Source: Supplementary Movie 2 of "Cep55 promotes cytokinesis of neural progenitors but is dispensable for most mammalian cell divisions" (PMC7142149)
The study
The authors ask whether Cep55, a protein that in cultured cell lines recruits the ESCRT membrane-cutting machinery to the midbody, is needed in mouse tissues and primary cells for abscission, the cutting of the thin intercellular bridge that joins two daughter cells at the end of division.

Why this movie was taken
It is the control for an inducible Cep55 deletion. The cells are adherent neural progenitor cells from E13.5 mouse cortex, genotype Cep55F/F; R26-CreERT2/+, given only ethanol (vehicle), not the 4-hydroxytamoxifen that activates Cre. Transmitted light only (the authors call it bright-field), no fluorescent marker; long-term imaging with a 20x objective. Single panel. The printed clock runs from -10 to 350 min over 37 frames, about 10 min apart; what time zero marks is not stated. Scale bar 10 µm. White arrows were added by the authors: the first marks the cell to follow, and a second marks a site of interest.

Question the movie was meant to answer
What does the marked cell do over about 6 h, and how does its shape and any connection to other cells change?

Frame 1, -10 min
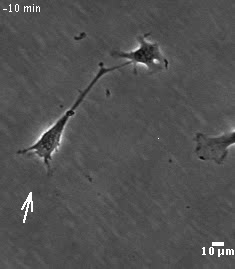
The marked cell is a neural progenitor from embryonic mouse cortex, spread on its substrate and still in interphase: its body is flat and tapered, with short protrusions at the broad end and granular cytoplasm. With only vehicle given, CreERT2 should stay out of the nucleus and the floxed Cep55 should remain intact, so this cell shows the normal behaviour against which deletion will be judged.

When such a cell divides, it typically rounds up, separates its chromosomes and constricts an actomyosin ring, leaving the daughters joined by a thin, microtubule-filled bridge with a dense midbody at its centre. In cultured cell lines, Cep55 at the midbody recruits ALIX and TSG101, which bring in ESCRT-III to cut the bridge. The experiment asks whether progenitors need that route, so what matters is whether a bridge forms, how long it lasts and whether it breaks.

At present the cell extends a slender process, roughly 70 µm long, that bends at a small thickening and reaches the neighbouring cell. It is probably a migratory or neurite-like process touching that neighbour, but a stretched bridge from an earlier division cannot be excluded. The dense knob at its base could be a varicosity, a midbody remnant or attached debris; without a marker, its shape alone cannot decide.

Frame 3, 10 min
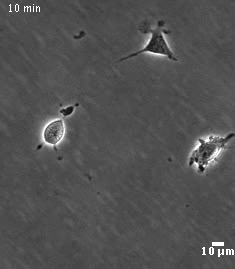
The marked progenitor is rounding up, very probably to enter mitosis. Its spread body has drawn into a compact lemon shape about 20 µm long, and the strong phase halo shows that it now stands taller. In other cells, rounding combines release of focal adhesions with a stiffening actomyosin cortex and osmotic swelling, which makes room for the spindle. Most of the change was complete by 0 min, so time zero probably marks the onset of rounding. No chromosome plate can be made out yet.

The long process collapsed at the same time. By 0 min it had thinned into a string of beads, as membrane tubes do when their cytoskeletal support fails, and by 10 min only a dense clump remained beside the cell's pointed end, with short adhesive remnants at the opposite end. This favours a withdrawn interphase process over an old division bridge, though it does not exclude one. The former neighbour has lost visible contact and reshaped itself without rounding.

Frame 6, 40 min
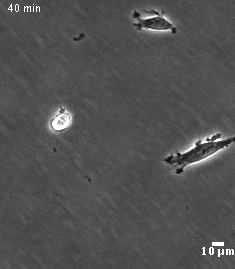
The marked progenitor has finished rounding up and is probably in mitosis before cytokinesis, since no cleavage furrow or second cell is visible. Rounding was gradual until 30 min: the pointed end smoothed over and a dark, irregular mass appeared in the middle of the cell, probably condensed chromosomes gathering in prometaphase, though this cannot be confirmed without a DNA marker.

Between 30 and 40 min the cell abruptly moved about 10 µm toward the clump left by its former process, and the clump shrank to a small tuft against its surface. The attachments on the opposite side disappeared at the same step, leaving a speck on the substrate. Probably those anchors gave way and the remaining tether pulled the loosened cell across while its material was drawn back in.

The smooth, unblebbed outline argues against apoptosis. Nearby cells stay spread and keep changing shape, so rounding is specific to this cell.

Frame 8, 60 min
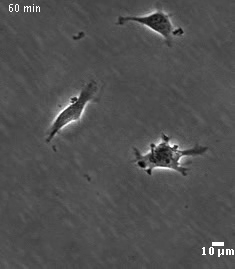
The marked progenitor loses its rounded form and respreads along one axis, as cells do when they leave mitosis, although no division can be seen yet. By 50 min it had sent out a pointed process beside the tuft and its halo had dimmed, while a dark mass, probably chromatin or a nucleus, still lay in the rounded part. By 60 min it is a thin spindle about 65 µm long, with a broad, faint lamella at one end and a narrow tail at the other. Respreading this fast probably reflects Rac- and Arp2/3-driven actin growth stabilised by new integrin adhesions.

No furrow, bridge or second daughter is visible: the body is still roughly 10 µm across beside the tuft and its outline is continuous. In another control progenitor of this study a furrow is plain by 20-30 min after a similar start, so here it may be late, or hidden where two spreading daughters overlap. With 10 min sampling and no DNA marker, mitotic slippage, a failed division or a brief loss of adhesion without mitosis also remain possible.

The neighbour to one side contracts too, shifts its body about 30 µm and becomes star-shaped by 60 min. Contracting and respreading thus also happens without visible division, so rounding alone does not prove mitosis.

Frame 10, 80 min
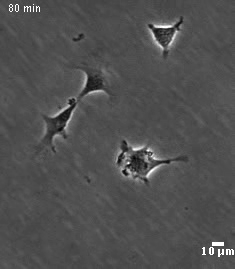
The marked progenitor has very probably divided: two daughters are now pulling apart, joined by a thin neck, which makes mitosis the best reading of the earlier rounding. The spindle at 60 min was probably either a late mitotic cell just before its furrow showed or two daughters already respreading.

By 70 min the body has a waist beside the tuft, with a lobe on each side. By 80 min the waist is only a few micrometres wide or less, and each daughter has its own dense, nucleus-sized centre, about 45 µm apart. Each spreads away from the other, so traction by their opposed lamellae probably stretches the neck as the actomyosin ring finishes closing.

The neck is probably becoming the intercellular bridge on which Cep55 would act. Without a marker, neither midbody nor membrane continuity can be confirmed, and the tuft alongside predates the furrow, so it should not be taken for a midbody of this division. Abscission is not evident yet.

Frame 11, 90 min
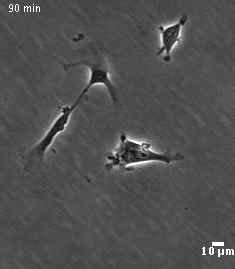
The two daughters are drawing the neck between them into a long, thin intercellular bridge, which strengthens the case for division. In 10 min the connection has grown from a short waist to a straight strand about 25 µm long and roughly 2 µm wide. The cell centres moved only about 8 µm farther apart, so much of this length probably came from the tapered facing ends of the daughters narrowing into the strand.

The straightness suggests tension from crawling in opposite directions. One daughter has lost its side protrusions and become a slim spindle with a broad lamella at its far end; the other has gathered into a compact body with several outstretched processes.

The tuft travels with the spindle-shaped daughter, beside the base of the bridge, so it is attached to that cell. A slight thickening nearer the other daughter could be a midbody or just uneven cytoplasm. The strand looks continuous, so abscission is not evident, although phase contrast cannot prove that cytoplasm is still shared.

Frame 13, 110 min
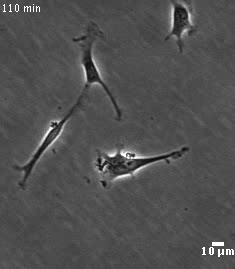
The daughters keep stretching their intercellular bridge as both crawl and repolarise, and the connection is becoming uneven, though it still looks continuous. It lengthens from about 25 to 35 µm while the cell centres separate by only about 6 µm, so part of the gain again comes from the spindle-shaped daughter narrowing at its inner end.

By 110 min the half next to that daughter is a thick, tapered process with faint flattened edges, probably spreading cytoplasm on the substrate. The half next to the other daughter is thin and pale, with a small dense spot where it meets the cell body. That spot is a candidate midbody, displaced toward one daughter, but it could equally be a varicosity. Thinning beside it would fit a bridge maturing toward abscission, although a cut narrower than the optics resolve would be missed.

The second daughter withdraws its side arm, elongates away from the bridge and extends another slender process. The spindle daughter's broad lamella collapses into a forked tip.

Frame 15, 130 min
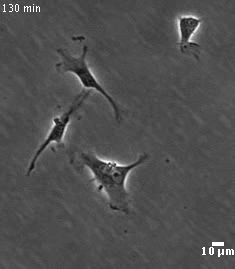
The daughters stop pulling apart and move back toward each other, so their bridge loses tension without clearly being cut. Their centres close from about 60 to 47 µm. The connection bends at 120 min, then shortens to about 25 µm by 130 min, when it has become a pale, flat band with two roughly parallel edges.

The spindle-shaped daughter has probably reversed polarity: its outer fork has collapsed into a single thin tail, its body shortens, and its sister-facing process broadens. Probably actin-driven spreading of that process now surrounds or overlies the bridge. Alternatively, the bridge has already been cut and this is a new protrusion touching the sister; phase contrast cannot separate these, so abscission remains unproven.

The small dense spot beside the second daughter is no longer distinct by 120 min, which weakens my midbody candidate. That daughter keeps its long process while its outer end spreads into a two-armed lamella, so both remain actively motile in interphase-like shapes.

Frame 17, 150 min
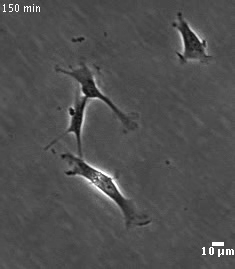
The spindle-shaped daughter crawls back to its sister, so the division bridge can no longer be told apart from ordinary cell contact. The two centres close from about 48 to 24 µm, mostly because the spindle daughter moves. At 140 min its sister-facing band has split into two prongs with a gap between them, and by 150 min its body abuts the sister, flanked by a faint lamella. A spreading actin-based protrusion would do this, which favours that reading of the band over a bridge alone. A slack bridge could still lie within the contact, so abscission is neither shown nor excluded.

At its other end this daughter shortens its old tail and touches the neighbour's lamella by 140 min. That link lengthens from about 10 to 20 µm as the body moves away, probably as an adhesive tether. A thin connection can thus arise without division, as probably happened before mitosis.

The sister's long process ends in a growth-cone-like fan, while the neighbour draws in a side arm and becomes bipolar.

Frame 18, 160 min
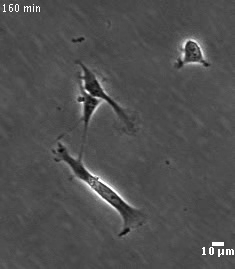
The spindle-shaped daughter keeps crawling into its sister and now lies against her flank, closing the distance between their centres from about 24 to 15 µm. A bright phase edge separates much of the two bodies, so they remain distinct cells rather than refusing, but any slack bridge is hidden in the contact and abscission is still unresolved. The tuft rides along about 12 µm, which confirms it is attached to this daughter.

Behind it, the link to the neighbour stretches from about 20 to 33 µm and becomes paler while its far end stays put. That supports an adhesive tether drawn out by the moving body. Its side process fades to a faint thread, probably a retraction fibre.

The sister pulls in her two-armed lamella to a single point and widens the fan on her long process, probably shifting her polarity toward it. The distant cell withdraws its long end and becomes a bright dome on two footholds, which could be early mitotic rounding or simply rear retraction.

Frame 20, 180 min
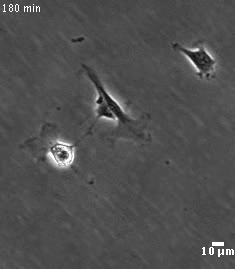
The neighbour lets go of its rear and contracts into a bright sphere about 20 µm wide. Its trailing lamella narrows by 170 min; the body then springs about 50 µm toward the spread front, leaving a retraction fibre and a dense spot behind. Mitotic rounding is possible given the dark central mass, but without a DNA marker simple rear release fits too. The distant cell shows the caution needed: it respreads without dividing, so its earlier dome was probably retraction.

The sister carries out the polarity shift suspected earlier. Her dense body, probably including the nucleus, slides about 20 µm along the long process, mostly after 170 min, as the fan becomes a broad lamella and a tail trails behind. The spindle-shaped daughter, now compact, stays against her flank with its tuft.

Its tether reached about 40 µm at 170 min; by 180 min only a stub with a knob and a faint thread point to the neighbour. Any division bridge remains hidden, so abscission is unresolved.

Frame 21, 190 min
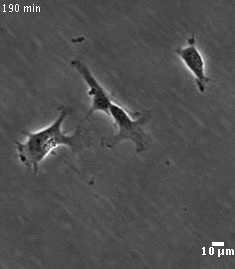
The daughters stop lying side by side and slide into an end-to-end arrangement, their centres separating from about 9 to 19 µm. The sister's spindle-shaped body advances behind her broad lamella, which spreads into several lobes. The tuft-bearing daughter moves about 10 µm the opposite way and now seems continuous with the long process that looked like the sister's tail at 180 min. Probably she spread along that tail as the sister withdrew it, though overlap could hide whose process it is. They meet at a narrow, dark junction, which could be simple adhesion or conceal a remaining bridge, so abscission is still unresolved.

The neighbour respreads within 10 min as one broad, many-armed cell with no furrow. Such brief rounding favours rear release over mitosis, although the marked cell's hidden furrow at 60 min urges caution. A faint thread from the tuft-bearing daughter again runs to its new lamella, so contact persists or has re-formed.

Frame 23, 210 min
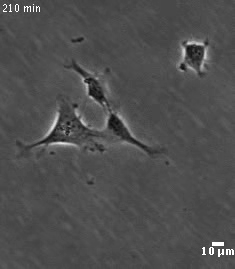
The daughters pull apart end to end, drawing their contact into a narrow strand. Their centres separate from about 20 to 33 µm, nearly all by 200 min; the junction then keeps thinning, and by 210 min is an uneven, beaded connection about 10 µm long with pale gaps. This could be the old division bridge re-exposed, or adhesive contact and retraction fibres peeling apart. The beads cannot be assigned to a midbody, so abscission remains unresolved.

The sister collapses her many-lobed lamella by 200 min into one tapering process, which lengthens and spreads a small tip by 210 min, probably as actin growth and traction concentrate at one front.

The neighbour moves its body, with its cluster of granules, about 20 µm toward the pair, leaving a long tail, and its lamella now meets the sister's flank. The tuft-bearing daughter's thread to the neighbour disappears by 210 min, confirming that such links are transient. The distant cell contracts and respreads undivided again.

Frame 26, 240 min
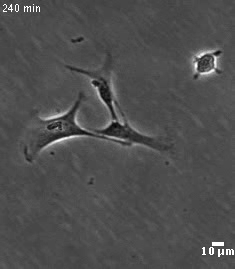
The daughters stay about 30-35 µm apart but rebuild their contact into two parallel links, which weakens the case that a strand between them must be the division bridge. Beside the beaded connection, a second, outer strand appears by 220-230 min. By 240 min the inner link is a dark, tapered process from the tuft-bearing daughter, ending at a narrow junction on the sister flanked by bright phase edges. One division leaves one bridge, so at least one link is probably a protrusion or retraction fibre; the other could still hide the bridge, and abscission stays unresolved. The sister's body is drawn to a point at the junction, suggesting tension, while both daughters spread thin outer lamellae.

The neighbour collapses its lamella against the sister by 220 min, then spreads on the opposite side and shifts away, probably reversing polarity, leaving a slim process along her flank. Its thread to the tuft-bearing daughter at 230 min is gone by 240. The distant cell rounds up at 230 min, then regains footholds; mitosis remains possible.

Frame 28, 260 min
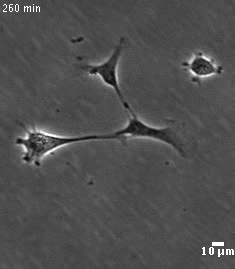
The daughters pull apart again and stretch their remaining link, which is now a single strand with a dense swelling. Their centres separate steadily from about 34 to 50 µm as both extend processes outward. By 250 min the outer of the two links has withdrawn, leaving a small knob near the tuft-bearing daughter's process, so it was probably a protrusion or retraction fibre.

By 260 min the surviving link is about 30 µm long, with a dark swelling a few micrometres long partway along; beyond it, paler, closely paired threads reach the sister. The swelling is a candidate midbody, but material from the withdrawn strand or the thickened tip of a process would look similar. Connection persists, but whether it is uncut bridge or adhesive contact remains unresolved.

The neighbour collapses its broad lamella and contracts onto stubby footholds, drawing out a long process that still touches the sister, so adhesive links can look equally bridge-like. The distant cell stays compact and undivided, leaving mitosis possible.

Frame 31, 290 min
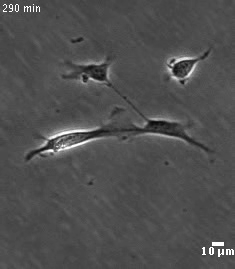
The daughters keep crawling apart and draw their link into a thin, taut thread, which again looks like a late division bridge but has not visibly broken. Their centres separate from about 50 to 70 µm, mostly by 280 min as the sister moves away, and the link lengthens from about 30 to 45 µm. The swelling at 260 min shrinks by 270 min to a slight thickening at the end of the tuft-bearing daughter's dark process, about 10 µm short of the sister, and no distinct swelling remains there by 280 min, when the whole thread is narrow and dark. It was therefore probably the cytoplasm-filled tip of that process, which weakens my midbody candidate. A small bead appears nearer the tuft-bearing daughter's half of the thread at 290 min, but beads also form on stretched membrane, so uncut bridge and retraction fibre remain possible.

By 290 min the tuft-bearing daughter has withdrawn one arm and spread a two-pronged lamella away from her sister, probably maintaining tension.

The neighbour reverses: its rear spreads, then collapses, and its body advances about 25 µm toward the sister behind a new fan-like lamella. The distant cell extends a process undivided, making mitosis less likely.

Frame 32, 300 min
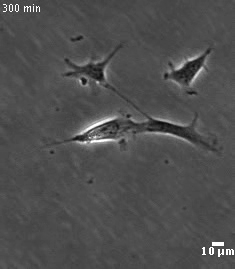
The daughters' link stays unbroken under tension, but its bead can no longer be made out, removing the latest midbody candidate. Their centres separate from about 70 to 76 µm and the link reaches roughly 50 µm. Only the first 10 µm or so next to the tuft-bearing daughter thickens, from a dense knob at its base into a short tapered process, probably as her cytoplasm and cytoskeleton extend onto the thread; the rest, including the bead's former position, stays thin. Such loss of a bead suggests mobile material rather than a fixed midbody, but a bridge is not excluded, so abscission remains unresolved.

That daughter becomes star-shaped, extending a new side process about 20-25 µm long, probably to pull and probe in several directions. Her tuft now sits across a narrow gap and may be detaching.

The neighbour's body, with its oval nucleus, surges about 25-30 µm into the space behind its fan and meets the sister broadly, while its rear thins to a fibre, as expected when rear adhesions release and myosin contracts. The distant cell flattens undivided, so its long rounding was very probably not mitosis.

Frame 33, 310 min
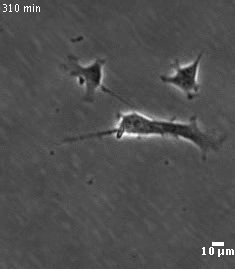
The link between the daughters may now be giving way at the sister's end, but a clean cut is not shown. Its traceable length drops from about 50 to 30 µm, and the thread fades at the neighbour's bright edge instead of reaching its former insertion on the sister. Detachment or abscission followed by recoil would do this, but so would the neighbour's body and halo hiding the far part. The part still in view is straight and about half as dense as before, which fits a thread that is still being stretched. The dense knob at the base of the tuft-bearing daughter's process, present since 290 min, stays in place and is probably cytoplasm rather than a midbody.

She also pulls in her long side process and spreads a pale lamella beside the link, becoming more compact. Her tuft again touches her flank, so it was not detaching as I suggested.

The neighbour's rear springs about 35 µm forward, leaving a tail of about 45 µm, probably through myosin contraction after adhesion release. Its body now abuts or overlaps the sister, so the border between these two cells is hard to trace, while the sister's far end fans out.

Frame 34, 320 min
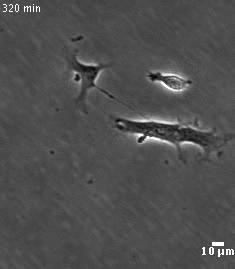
The link between the daughters has not given way as I suggested at 310 min: the tuft-bearing daughter still holds a taut thread, now traceable for about 50 µm to the edge of the merged sister-neighbour profile. The apparent shortening was therefore probably concealment by the neighbour's body and halo, not recoil. Her dense knob no longer sits at the base; a spindle-shaped swelling lies about 18 µm out, where the thick process narrows to the thread. This is probably cytoplasm moving outward, though a midbody is possible. Whether the thread ends on the sister or the neighbour cannot be seen, so abscission remains unresolved.

She also withdraws her ragged outer lamella and becomes a four-pointed star, probably anchoring against the thread's pull.

The neighbour's 45 µm tail is gone, leaving a stalked knob on the flank, probably retracted tail material. Its body has flattened along the sister, so the two share one profile about 100 µm long. The distant cell contracts into a bright, undivided spindle.

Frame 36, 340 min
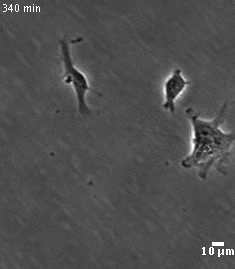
The last visible link between the daughters is lost, so they are now probably separate. At 330 min the tuft-bearing daughter still holds a straight, fine thread, which the authors' second arrow marks as the intercellular bridge before abscission. The thread now carries a distinct dense body about 43 µm out, some 25 µm beyond the earlier swelling, with only a faint trace past it. That makes a midbody more plausible than I allowed at 320 min, though a cytoplasmic bead remains possible. By 340 min only a stub of about 10-13 µm remains, ending in a dark spot. A taut strand that broke beyond the dense body and recoiled would bring that body back to the tip, so she may have kept it; this is a guess. If the thread was the division bridge, it lasted over four hours, far longer than the roughly one hour of HeLa cells but shorter than the average of 8 h in naive mouse embryonic stem cells [PMC9603694]. Cep55-ESCRT cutting, mechanical rupture and retraction-fibre release would look alike.

Freed of the thread, she withdraws a side arm and becomes bipolar. The merged sister-neighbour profile first draws out a tail about 40 µm long, then retracts it and spreads, probably by rear release. The distant cell rounds and respreads undivided.

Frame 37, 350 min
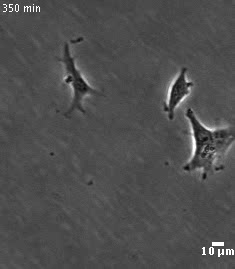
The tuft-bearing daughter shows no renewed link in a second consecutive frame, which strengthens the case that the daughters are now separate. The short stub left at 340 min is widening into a tapered arm about 12-15 µm long, probably as actin and cytoplasm fill the remnant. Her opposite side puts out a fine spike and her lower foot splits into two prongs, so she becomes a four-armed, interphase-like cell with her tuft still attached.

The broad profile draws in a fine side process and pulls its ragged corner into a solid arm. Its edges become smoother and more concave, as expected when actomyosin tension builds between adhesion sites. Its cluster of bright granules is the neighbour's, so the neighbour is certainly part of it. The profile also runs to the edge of the recorded field and no border is visible inside it, so the sister may lie within it or may have moved partly out of view.

This control therefore ends with probable separation after a long-lived connection. Whether Cep55-ESCRT abscission or mechanical rupture ended it remains open.

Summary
Neural progenitors divide by rounding up, furrowing and drawing the last connection between daughters into a bridge that must be cut. In this vehicle control Cep55 should be intact. The marked cell was spread at -10 min, lost its long process and rounded by 10-40 min, elongated at 60 min, showed a waist at 70 min and had very probably divided by 80 min. As the daughters crawled apart, probably by lamellar traction, they stretched their neck into a strand about 25 µm long at 90 min and 35 µm at 110 min. They then turned back, lay flank to flank at 160-180 min, and separated again from 200 min. A taut thread reached about 50 µm at 300-320 min and carried a dense body at 330 min. By 340 min only a short, dark-tipped stub remained, and no link returned at 350 min, so the cells probably separated by breakage and recoil. Throughout, the cells extended processes, released their rears and reversed polarity, repeatedly making bridge-like links to an unrelated neighbour.

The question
The movie answers this partly. The marked cell rounds up, very probably divides, and its daughters respread and migrate with changing, interphase-like shapes (10-40, 80-110 min). They appear linked or in contact until about 330 min, and the tuft-bearing daughter is free of any visible link at 340 and 350 min. That separation is probable rather than certain, because the sister's border is lost within the neighbour's profile from about 310 min and that profile reaches the edge of the field at the end. The authors label the thread at 330 min the intercellular bridge before abscission. The images fit that reading but cannot prove it, since close contact at 150-190 min breaks the trace back to the bridge of 90-110 min. If it is one bridge, it lasted over four hours. How it was cut and any role of Cep55 remain unresolved; that role needs comparison with deleted cells.

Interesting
The daughters reunite before separating for good, and another control progenitor of the study also draws out a thin bridge, comes back together and parts later. Changing tension might influence abscission: in HeLa cells, the farther daughters can move apart, the later they abscise [PMC9730121], whereas in human fibroblasts tension itself can complete a stalled abscission [PMC5823655]. The reunion is clear, any effect on cutting a guess. Micropatterns that fix daughter spacing, with midbody and ESCRT-III reporters, could test it.

Progenitors make bridge-like links without dividing: the marked daughter did so with the neighbour at 150-170 min. These are probably adhesive tethers or retraction fibres, so bridges scored by shape alone may be overcounted. I am fairly confident. Tubulin and midbody labels, plus photoactivated GFP to test cytoplasmic continuity, would separate the two.

One daughter keeps a dense tuft to 350 min. It probably derives at least partly from the dense knob that already sat at the base of the long process at -10 min, before that process collapsed. It might be a midbody remnant of an earlier division, inherited membrane or cytoskeletal material, or merely attached debris. Its retention is clear, its nature unknown. Membrane and midbody labelling before division, electron microscopy and tracking daughter fates across many divisions could tell.

